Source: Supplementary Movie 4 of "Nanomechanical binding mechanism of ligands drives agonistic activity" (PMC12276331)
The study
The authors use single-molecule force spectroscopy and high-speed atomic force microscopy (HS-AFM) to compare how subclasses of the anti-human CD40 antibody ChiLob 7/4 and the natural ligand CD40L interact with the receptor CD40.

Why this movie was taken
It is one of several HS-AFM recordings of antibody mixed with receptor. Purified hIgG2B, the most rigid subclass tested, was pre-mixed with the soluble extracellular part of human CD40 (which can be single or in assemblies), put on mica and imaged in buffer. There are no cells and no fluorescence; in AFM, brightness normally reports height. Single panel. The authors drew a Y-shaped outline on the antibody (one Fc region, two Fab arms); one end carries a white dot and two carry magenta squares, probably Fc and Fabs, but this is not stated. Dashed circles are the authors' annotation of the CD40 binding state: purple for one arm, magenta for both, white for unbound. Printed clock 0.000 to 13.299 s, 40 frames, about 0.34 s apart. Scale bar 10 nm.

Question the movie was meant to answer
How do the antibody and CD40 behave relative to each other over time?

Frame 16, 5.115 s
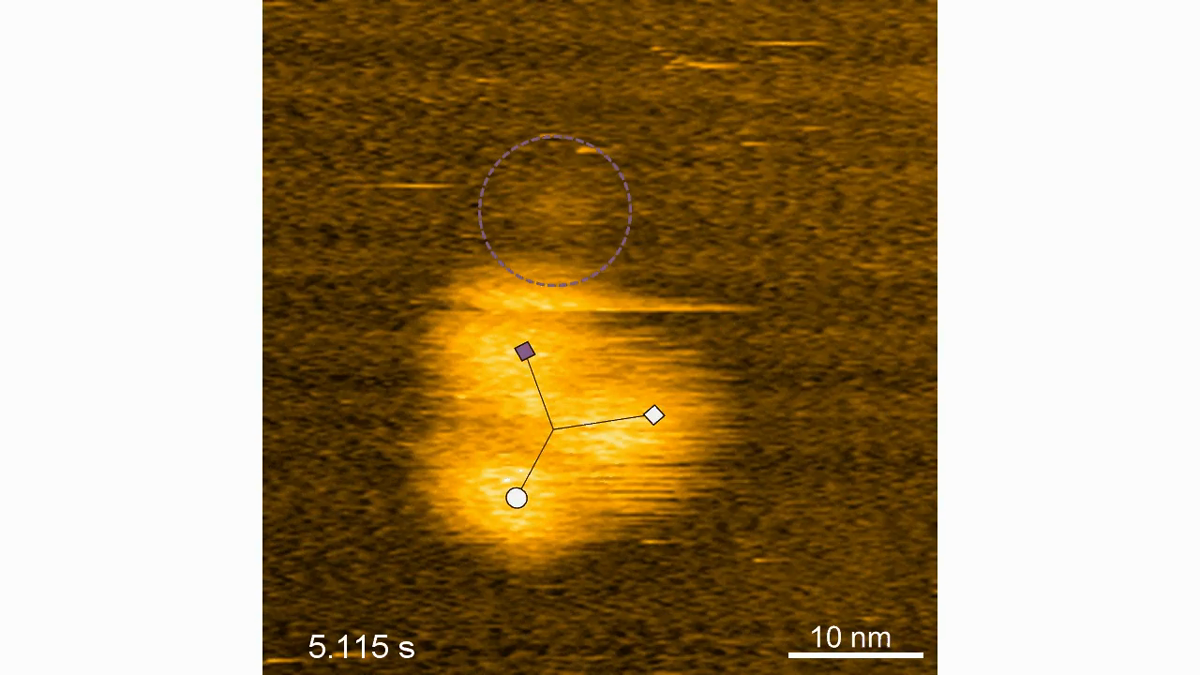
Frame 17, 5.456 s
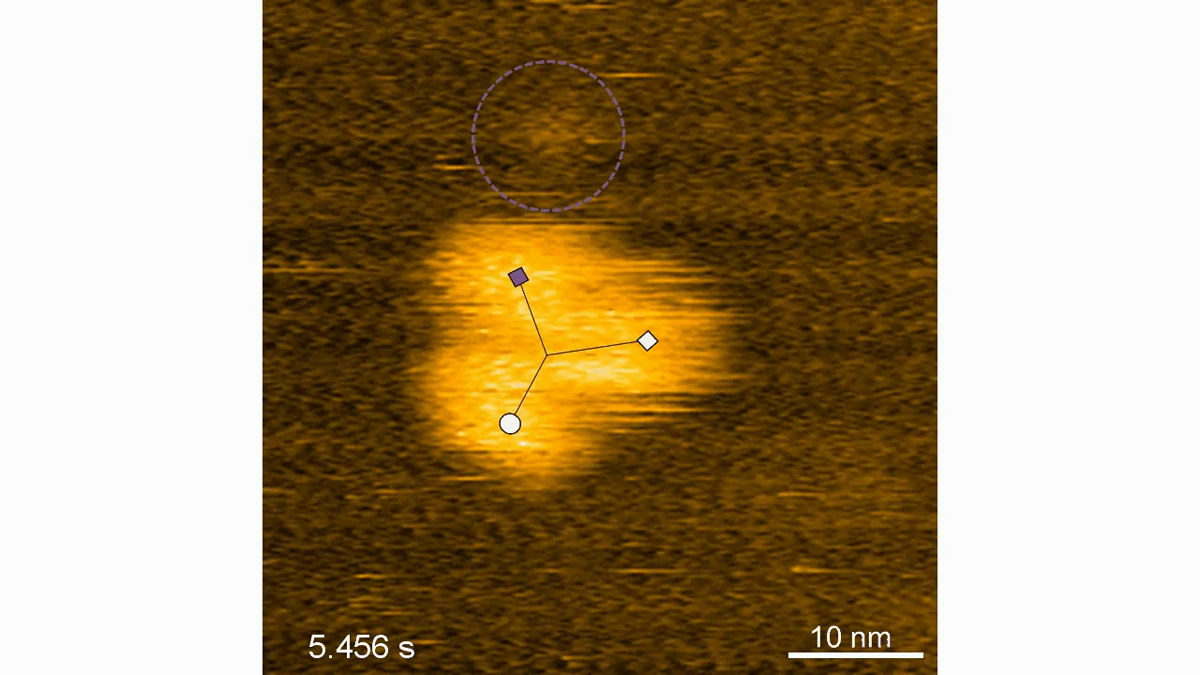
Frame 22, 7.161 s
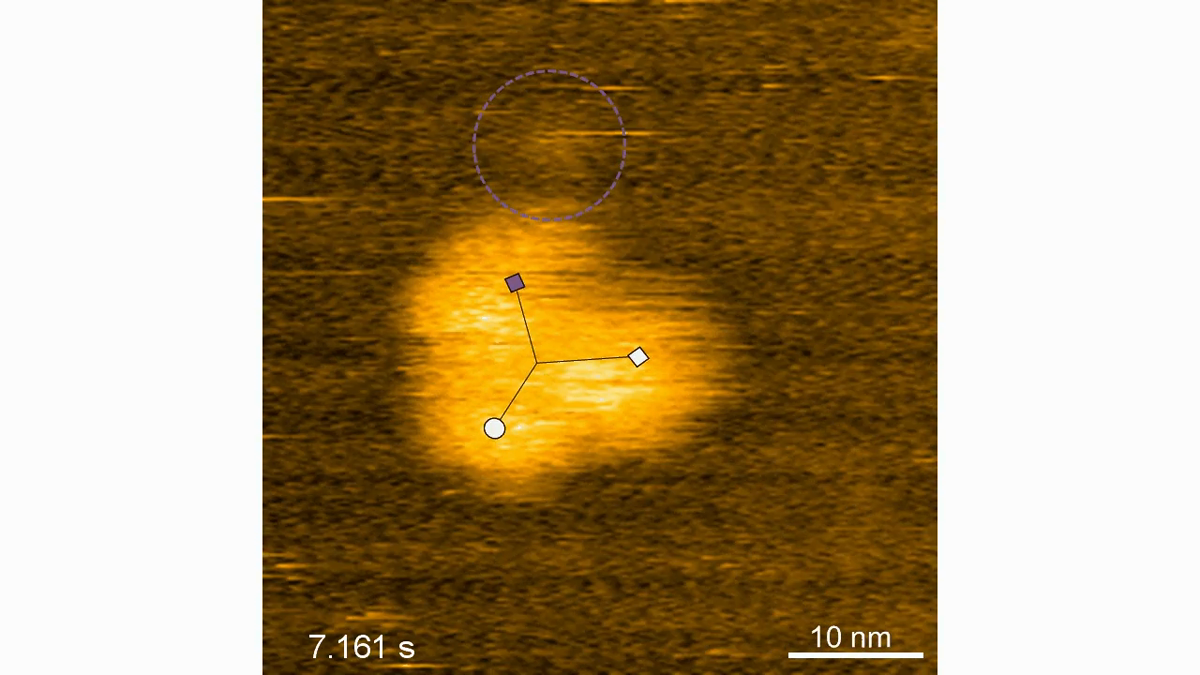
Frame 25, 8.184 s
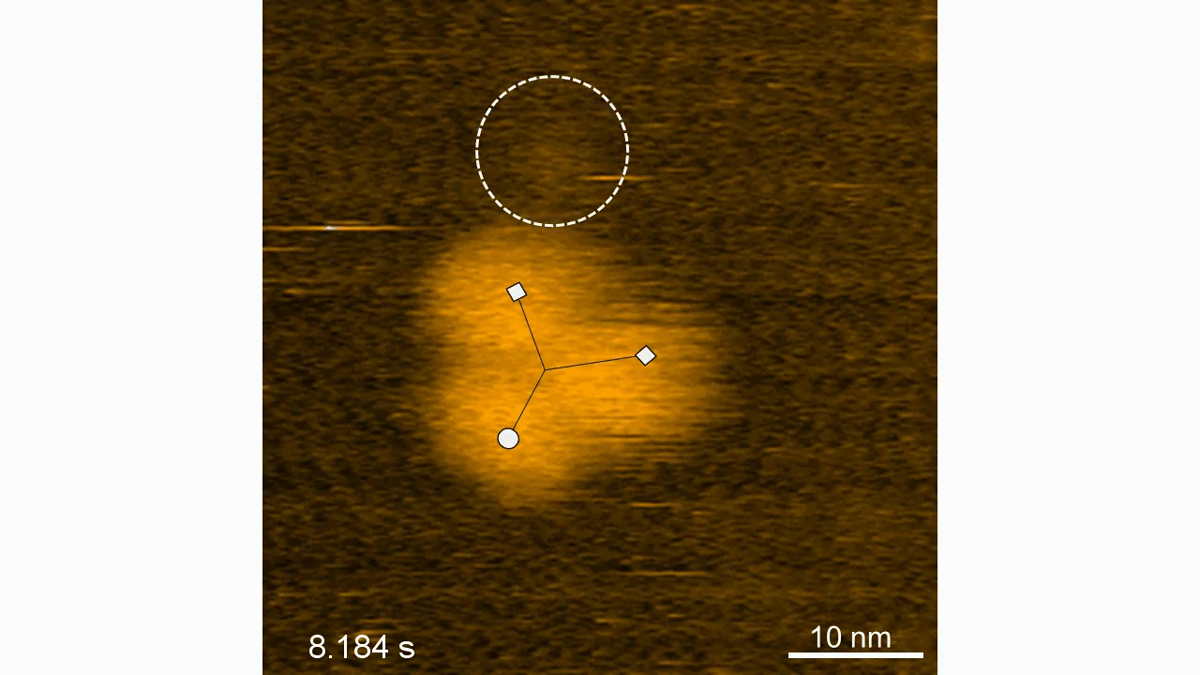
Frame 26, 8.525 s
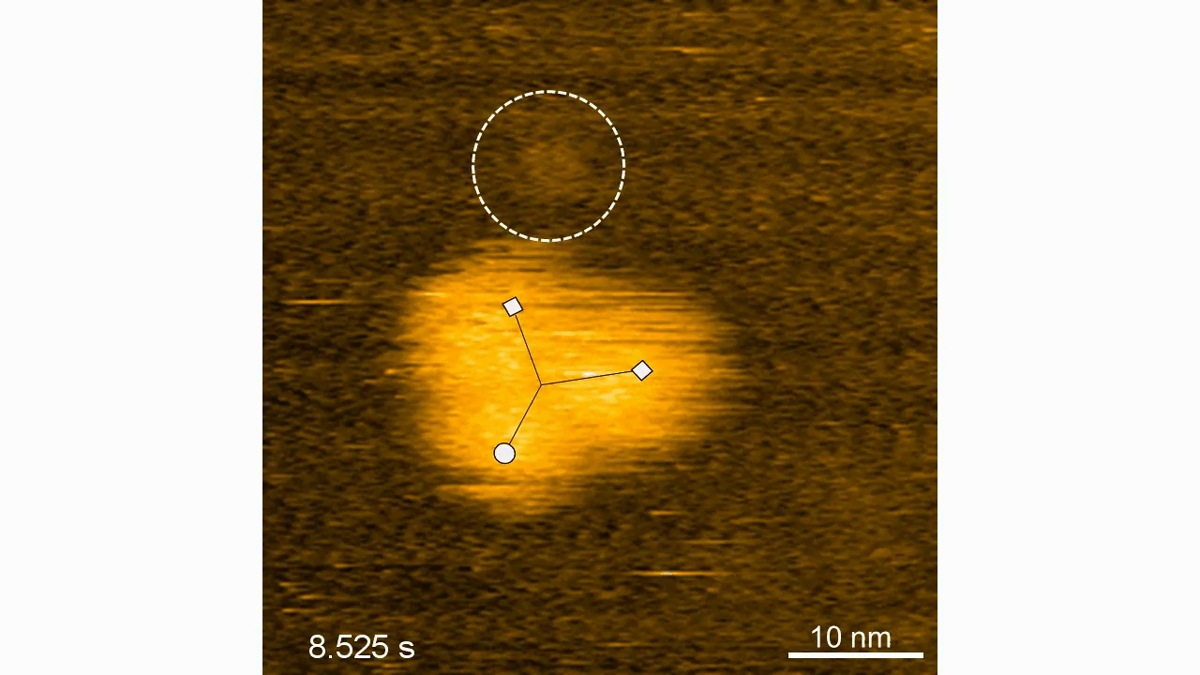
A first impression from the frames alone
The two scored releases look like different processes: one candidate stays put when 'unbound', the other disappears. Frames: when the first Fab is scored empty (7.843-8.525 s and 11.253-11.594 s), its patch stays visible at the same mica spot. When the second Fab is scored empty (5.115-9.548 s), no comparable feature remains beside it, and material returns only from 9.889 s. Inference: either a surface-adsorbed receptor is touched by one arm while a solution-exposed receptor exchanges at the other, or the two candidates are different things (a mica-held particle, and a moving part of the antibody). Pooling both into one bound/unbound count would mix surface-limited rebinding with capture from solution.

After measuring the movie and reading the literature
One receptor candidate stays, the other vanishes
In this atomic-force movie of one antibody, the spot scored as a receptor at one arm is still there in both of its scored releases while that arm draws back, whereas nothing particle-like remains at the other arm after its one release and a low shoulder appears there later, just after the antibody changes shape; what that second signal is remains untested.

An antibody and its receptor were scanned together on mica, and the authors score each arm as bound or unbound. The first reader noticed that the candidate receptor at one arm stays when called unbound while the other disappears. In this one molecule that contrast is in the pixels. Its cause is not tested: there is no antibody-only movie, no receptor dose series and no change of scan force.

The spot beyond the first Fab is present in 40 of 40 frames. In both scored releases (5 frames) its relative height is unchanged, 0.19-0.21 against 0.211 +/- 0.022, and what alters is the arm: its edge lies farther off than in any bound frame in 4 of 5 frames. Frame 25 is an exception and frame 35 is marginal. That mica holds the spot rests on one short excursion of the antibody, since both otherwise share the drift.

At the second site nothing particle-like stands in 14 of 14 empty frames, where a pasted copy of the first spot would have shown each time. Before that, the outer part of the site was also within the empty range in 7 of 10 bound frames, although nearer the Fab the signal was truly higher and more streaked. So something was there, but I cannot say whether a streaking arm or a merged receptor. From frame 30 a low shoulder is present in 9 of 9 frames ringed there; in frames 34-35, still scored bound, that spot is empty and the ring has moved. One frame before the shoulder the lobe with the white dot falls from 1.02 to 0.70, a single event.

Height sums fall around the scored release and do not rise at the return. The fall is about five patch volumes and coincides with an image jump, so it neither proves nor excludes a departing receptor.

Capture from solution is very unlikely on the paper's own numbers: ten rinses, plain buffer, and a wait of about an hour even at 10 nM, against 4.8 s (my arithmetic). A moving or reshaping antibody fits somewhat better than a mobile receptor, which stays possible because the shoulder has the first spot's height. Tip forces may contribute.

Strictly, a fixed patch under a white ring repeats in one of five opened movies (Movie 6, one event). Movie 7's ring misses the patch, Movie 9's holds streaks with another ligand, and Movies 3 and 5 score no release.

The paper reports arm movement against surface-immobilised CD40, and a reviewer doubted the HS-AFM reading; in what I read, releases are not sorted. For this movie, one bound/unbound count would mix unlike events.

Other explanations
1. A second CD40 leaves to solution and another is captured from solution (the first reader's first branch): about 3%. Against: 10 rinses after incubation at no more than 10 nM, imaging in plain buffer; the paper's hIgG2B k_on of 2.8e4 per M per s at 10 nM gives a mean wait of about one hour, against 4.8 s seen (my arithmetic; on mica the true rate is untested). For: the authors suspect soluble CD40 in the chamber adhering to the tip; the height sum falls around the release; one event cannot exclude luck.

2. A mobile CD40 held near, under or on the antibody that later parks as the shoulder: about 27%. For: shoulder height, one patch volume of rim material, raised ring-centre signal early; in Movie 6 ringed material switches between fixed patch and Fab side. Against: no rise in the height sum at the return; the lobe changed first.

3. Tip-driven events (pushed arm or receptor, streaks): about 35% as a contributor, not exclusive. For: streaks lie along scan lines; the HS-AFM tip breaks even streptavidin-biotin bonds; solution koff 0.03 per s means about 33 s, yet several changes are scored in 13 s. Untested: no line-rate or force series.

4. Same process at both sites, the second CD40 hidden by tip broadening against the Fab: about 10%. The paste test excludes a patch at the outer disc only, not one fully merged with the Fab.

5. Display scaling alone: below 2%; the difference survives normalising every frame.

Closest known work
Nearest: PMC12276331, the source (passages opened). Same data; reports arm movement with surface-immobilised CD40. Left as new: sorting the scored releases of this one movie into persisting and vanishing, and the lobe drop before the shoulder.

PMC7305102 (passages opened): HS-AFM of IgG on DNA-origami epitopes, wandering to monovalent to bivalent, wagging Fc and Fab. Same: arm exchange beside a fixed epitope. Differs: epitopes are anchored at known places and random mica adsorption is prevented.

PMC7496922 (passages opened): the HS-AFM tip disrupts streptavidin-biotin and hinders rebinding from solution. Same: scored releases can be tip-made. Differs: no antibody.

PMC6697678 (not opened, abstract only): HS-AFM of IgG1 with FcgammaRIIIa; a different receptor.

A search for the study of antibodies walking on surfaces did not return it, so it was not compared.

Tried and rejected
Gap signal between patch and Fab as release measure: bound and unbound overlap strongly (p=0.05), so edge distance was used. A fixed third mark on mica: faint spots in frames 1, 3 and 32 do not keep one offset from the patch. Mass balance: the height sum falls near the scored release and does not rise at the return, but it rests on plateau normalisation and the fall coincides with an image jump, so it decides nothing. Edge width by angle: late frames broaden to about 5.8 nm beside the second Fab, early bound frames (about 3 nm) do not differ from empty ones; one isolated 6.1 nm value elsewhere in 30-33 shows the noise. The outer disc was placed after seeing the late images, so the early-versus-empty result there is not a blind test. Exact heights: impossible.

